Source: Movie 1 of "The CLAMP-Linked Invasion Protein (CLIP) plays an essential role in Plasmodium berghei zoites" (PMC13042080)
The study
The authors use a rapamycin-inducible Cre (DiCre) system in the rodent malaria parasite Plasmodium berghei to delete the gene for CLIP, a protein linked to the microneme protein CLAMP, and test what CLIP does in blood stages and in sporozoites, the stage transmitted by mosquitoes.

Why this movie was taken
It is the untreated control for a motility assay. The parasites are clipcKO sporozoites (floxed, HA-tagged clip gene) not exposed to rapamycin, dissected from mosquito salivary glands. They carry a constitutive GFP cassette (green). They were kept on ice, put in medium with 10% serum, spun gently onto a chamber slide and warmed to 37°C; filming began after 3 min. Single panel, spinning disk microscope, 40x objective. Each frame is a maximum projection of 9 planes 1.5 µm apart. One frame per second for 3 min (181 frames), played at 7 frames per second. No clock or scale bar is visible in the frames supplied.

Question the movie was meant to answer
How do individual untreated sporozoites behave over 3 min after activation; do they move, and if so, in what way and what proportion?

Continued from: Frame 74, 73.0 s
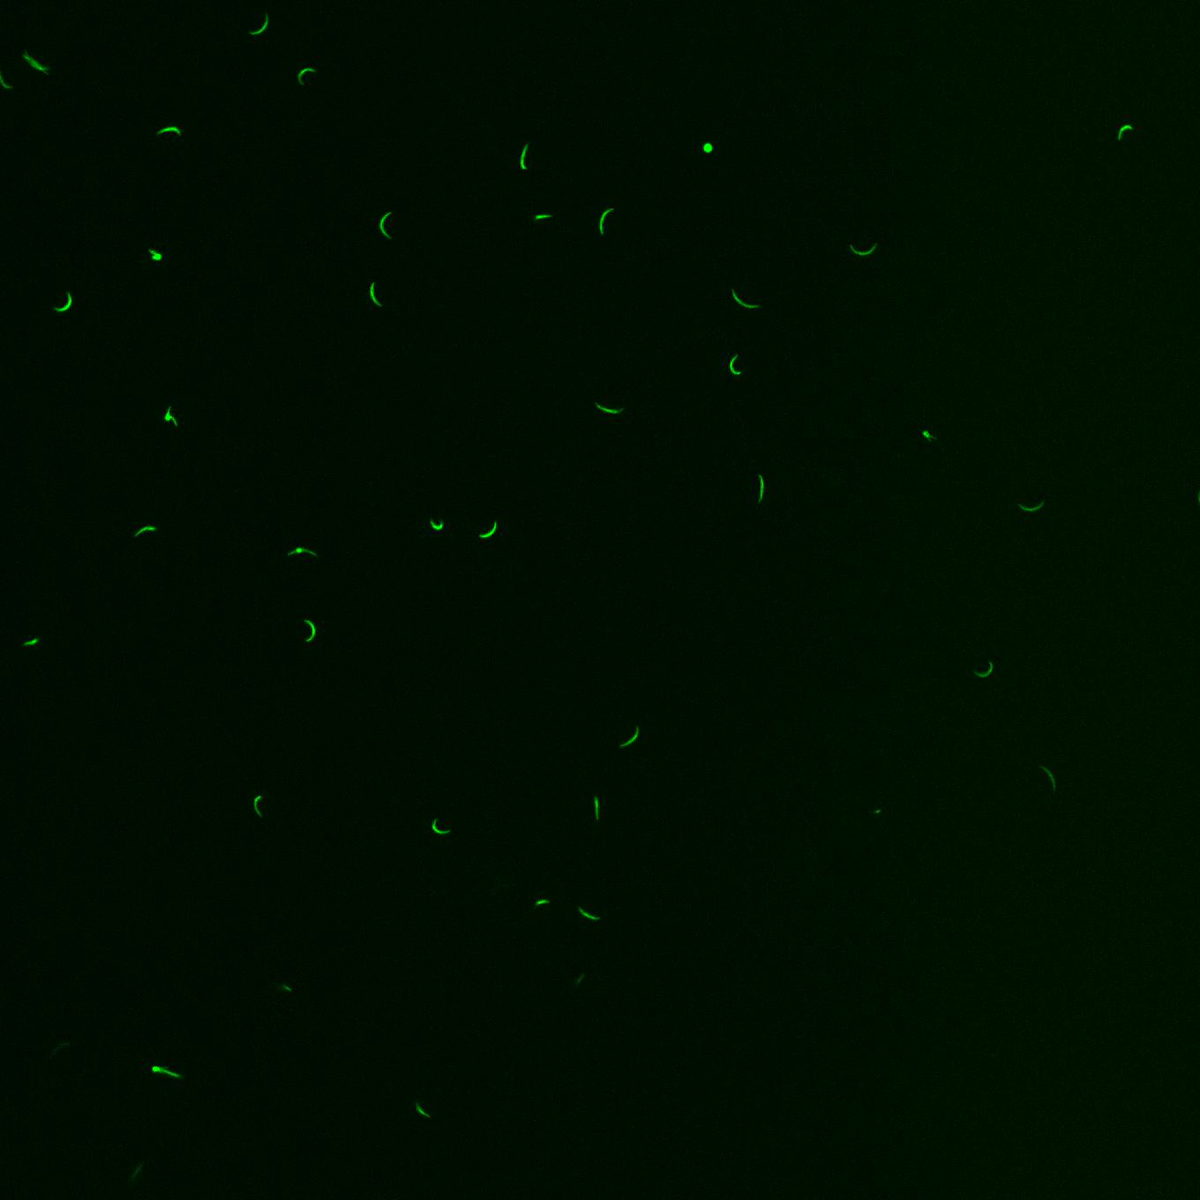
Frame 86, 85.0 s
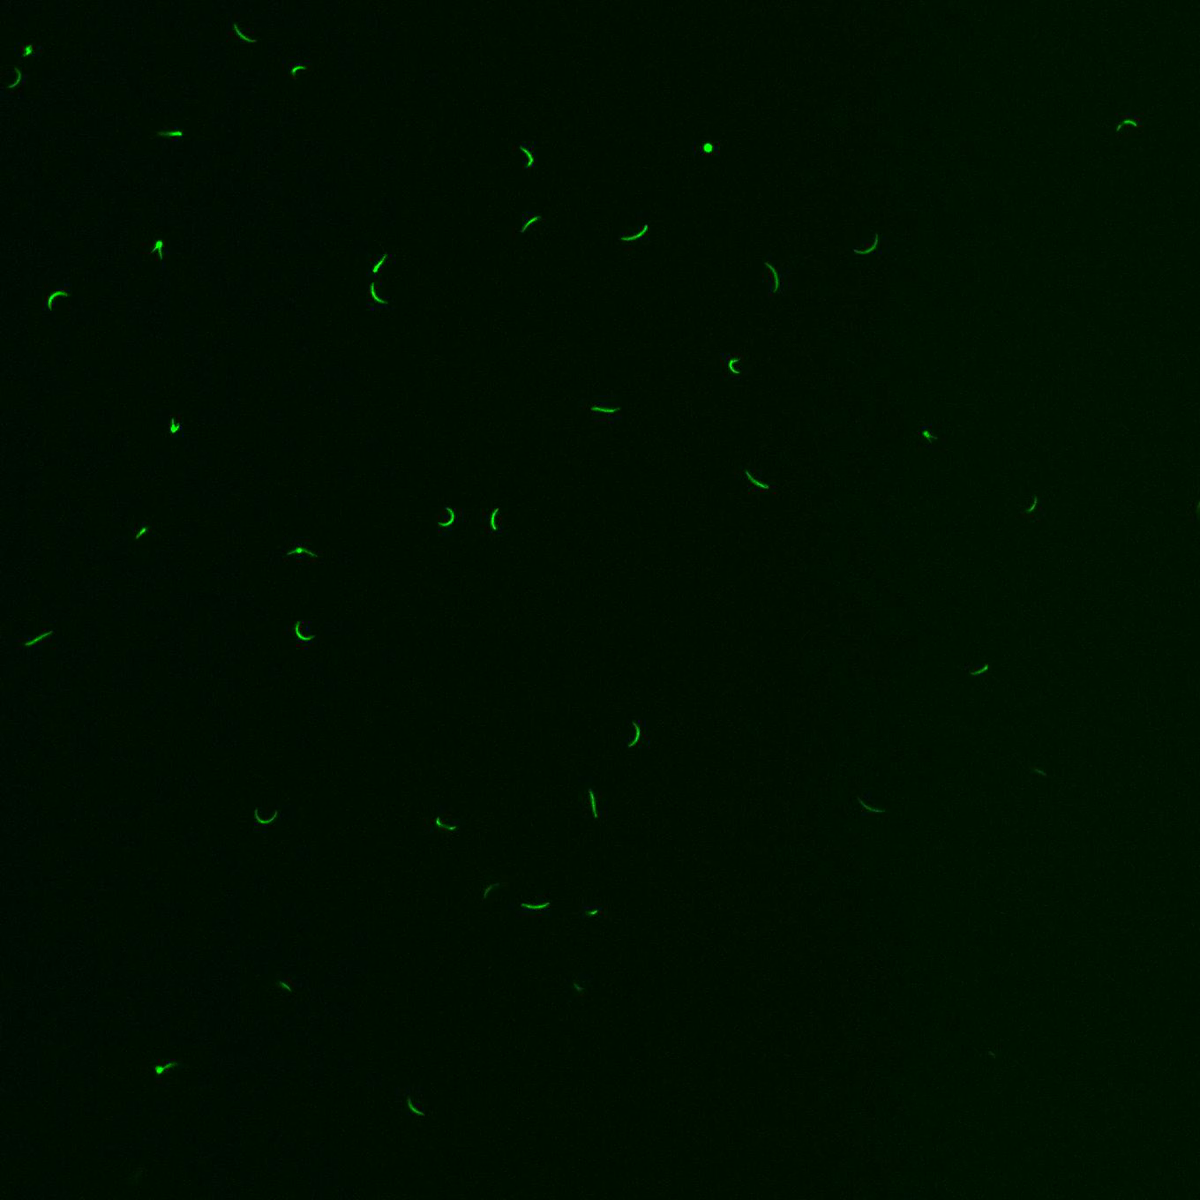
Traction keeps failing and returning cell by cell, while about a dozen of some 38 visible sporozoites, still roughly a third, glide. In the adjacent pair, the right cell turns about a fifth of a lap by 75 s, flattens to a bar at 76 s and re-forms at 77 s with its curve reversed, then holds still for 8 s. It probably rolled onto its opposite side, so a different face may now meet the surface. The left cell regains its curve by 75 s and creeps about a quarter lap counterclockwise by 85 s, so its lost full-length contact was reversible and its motor can still work.

A tight circler below them waits until 79 s, then sweeps more than half a lap in 6 s, as expected if a lingering adhesion finally released.

The two wide-arc neighbours fall out of step, which supports coincidence: the lower completes about a lap, while the upper straightens at 76 s, also re-forms bent the other way, and slides roughly two thirds of a body length toward the lower cell, now bending clockwise, before foreshortening. They touch or overlap at 83 s, yet the lower one continues. Rolling over can thus end a normal lap in two different cells.

Several stubs lengthen, probably lying down, while other cells shorten or fade. The round body remains inert.

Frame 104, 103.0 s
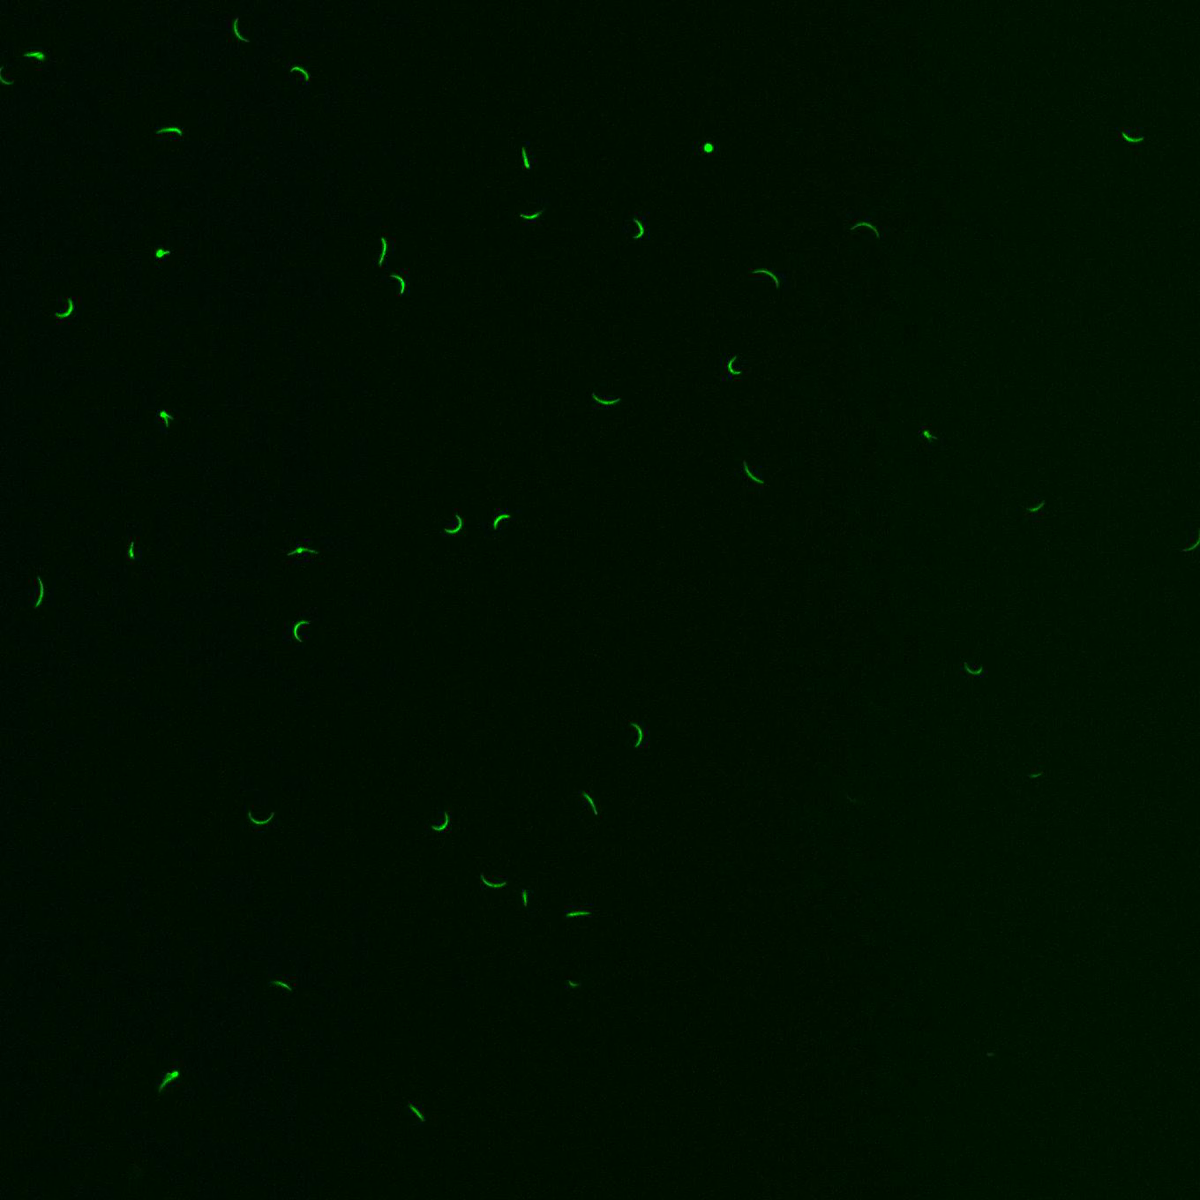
Gliding persists in about a dozen of some 38 visible sporozoites, still roughly a third, and traction can recover fully after a long stall. The left cell of the adjacent pair, once halted and then creeping, completes nearly two counterclockwise laps in 18 s, so its motor was probably never disabled. Its partner, lying with its curve reversed since it rolled, stays almost in place and drifts only about an eighth of a lap, clockwise. Either its adhesions hold without turning over, or the side now facing the surface gives poor traction.

The tight circler below them makes nearly three laps and the one near the left edge about two and a half, while several wide-arc cells complete roughly one. A straight parasite near that edge regains its bend by 94 s and immediately sweeps about half a lap, consistent with side-on contact restoring traction. The upper wide-arc neighbour lengthens again by 91 s but does not resume circling, so lying down is not sufficient.

One faint cell brightens into a crescent, probably settling, while another nearly fades out. The round body remains inert.

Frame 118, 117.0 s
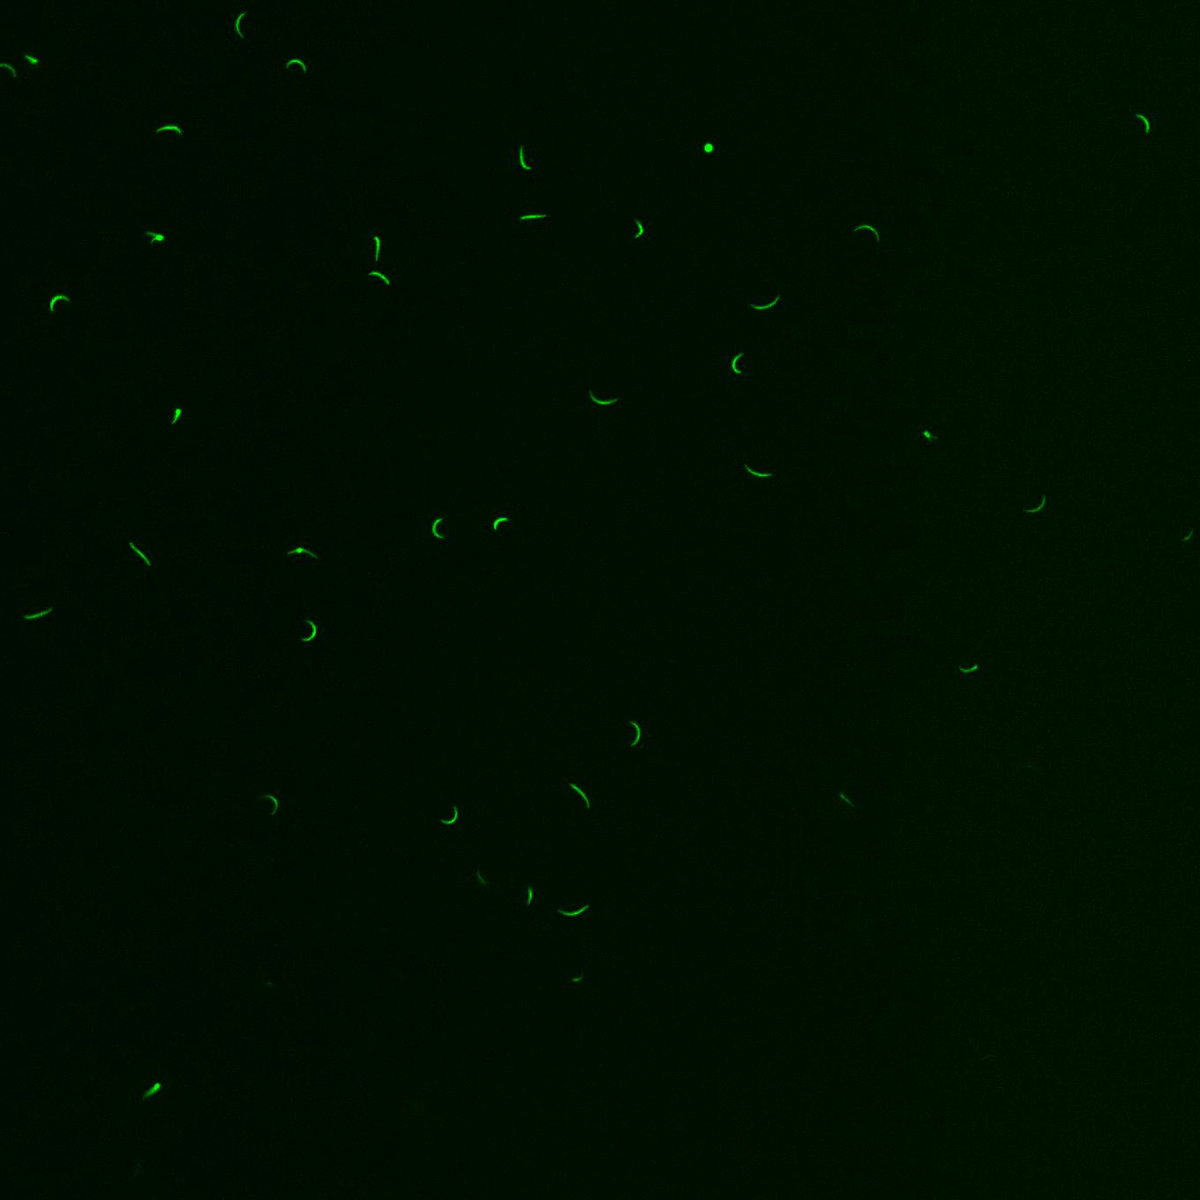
Gliding continues in about a dozen of some 40 visible sporozoites, nearer 30%, and the fast circlers show no fatigue. The tight circler below the adjacent pair and the one near the left edge each complete about two and a half counterclockwise laps in 14 s. Several wider-arc cells make roughly one.

Traction remains intermittent elsewhere. The pair's left cell turns about five eighths of a lap by 112 s, then stalls again; its partner, almost fixed since 77 s, keeps its crescent. The lower wide-arc neighbour stops by 105 s against the end of the upper one and stays there. Contact may be blocking it, though it passed that cell earlier.

A two-armed stub swings its arms through about half a counterclockwise turn while shifting roughly half a body length, so a tilted cell can probably still generate traction at a small contact.

Another stub lengthens after 110 s, probably lying down. Three cells fade, consistent with lift-off, while a faint one brightens. The round body remains inert.

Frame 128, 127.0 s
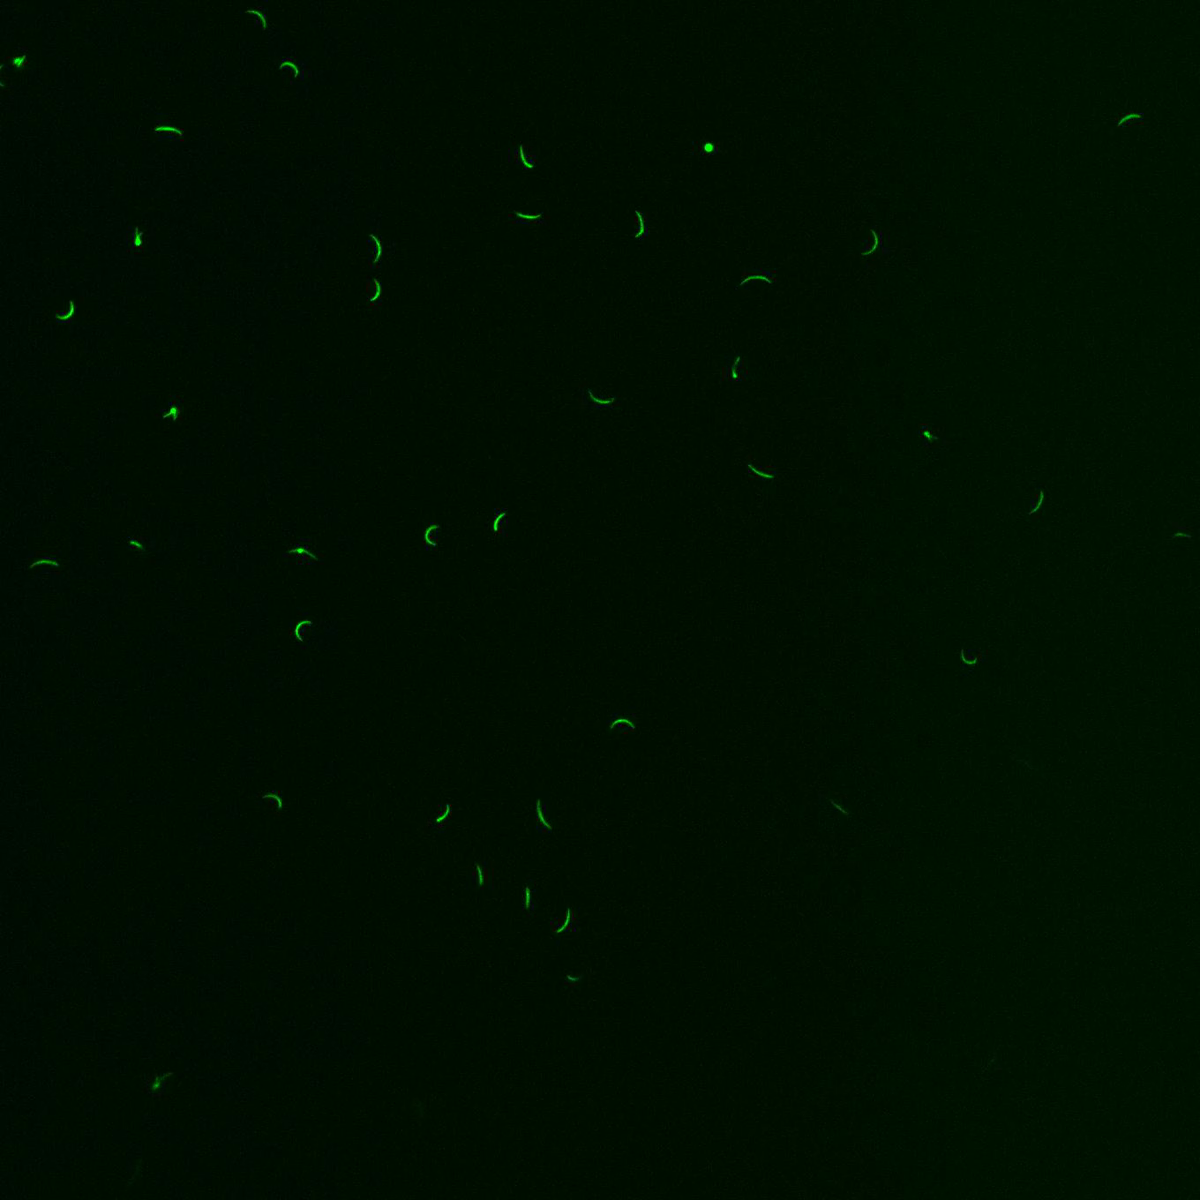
Traction returns in several stalled sporozoites, and about a dozen of some 40 visible, nearly a third, are gliding. A crescent in the lower half of the field, held in place since filming began, straightens, recovers its bend at 118 s and sweeps almost half a lap on a wide counterclockwise arc by 127 s. Its motor was therefore idle or restrained for nearly two minutes, not absent.

The lower wide-arc neighbour, stopped against the upper one since 105 s, holds until 120 s, then sweeps about three quarters of a counterclockwise lap. The upper cell changes from straight to a flat crescent by 122 s, so contact may have been holding both, though simultaneous adhesion release is also possible.

The left cell of the adjacent pair restarts and completes about a lap, while its partner creeps only about an eighth. The tight circler below them and the one near the left edge each make about one and a half laps, both slightly slower than before.

A nearly straight parasite near the left edge regains its bend and sweeps almost half a lap, again linking side-on contact to traction. Another shortens abruptly by 124 s, probably tilting up. A faint cell brightens, consistent with settling; the round body remains inert.

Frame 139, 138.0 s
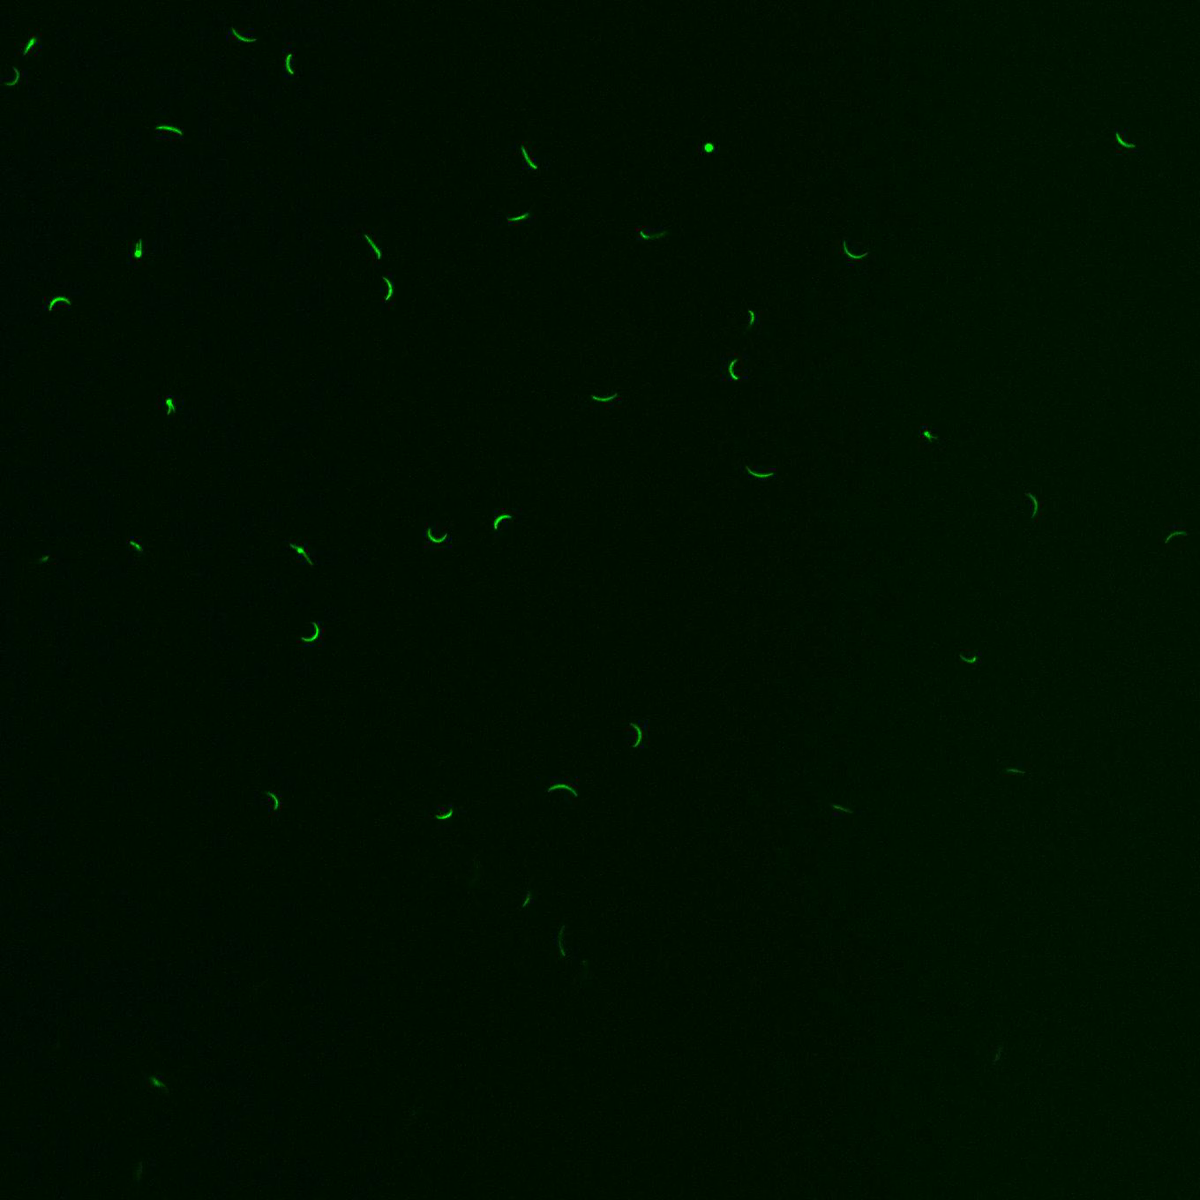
Gliding persists in about a dozen of some 38 visible sporozoites, again roughly a third. The tight circler below the adjacent pair and the one near the left edge each make about one and a half counterclockwise laps in 11 s. The pair's left cell makes about one and a quarter, so it has largely recovered; its partner only rocks slightly.

The lower wide-arc neighbour completes about a lap while the upper one, still close by, straightens without travelling. Proximity alone therefore does not block gliding, which weakens but does not exclude contact as the cause of the earlier stop.

Two cells show how losing full-length contact ends travel. One sweeps about half a lap until 134 s, then foreshortens; another kinks by 129 s, then shortens to a point, both probably rearing up. Conversely, a stub becomes a crescent by 129 s yet stays put, so contact is necessary but not sufficient.

Several lower cells fade, consistent with lift-off, while two faint ones elsewhere lengthen or brighten. The round body remains inert.

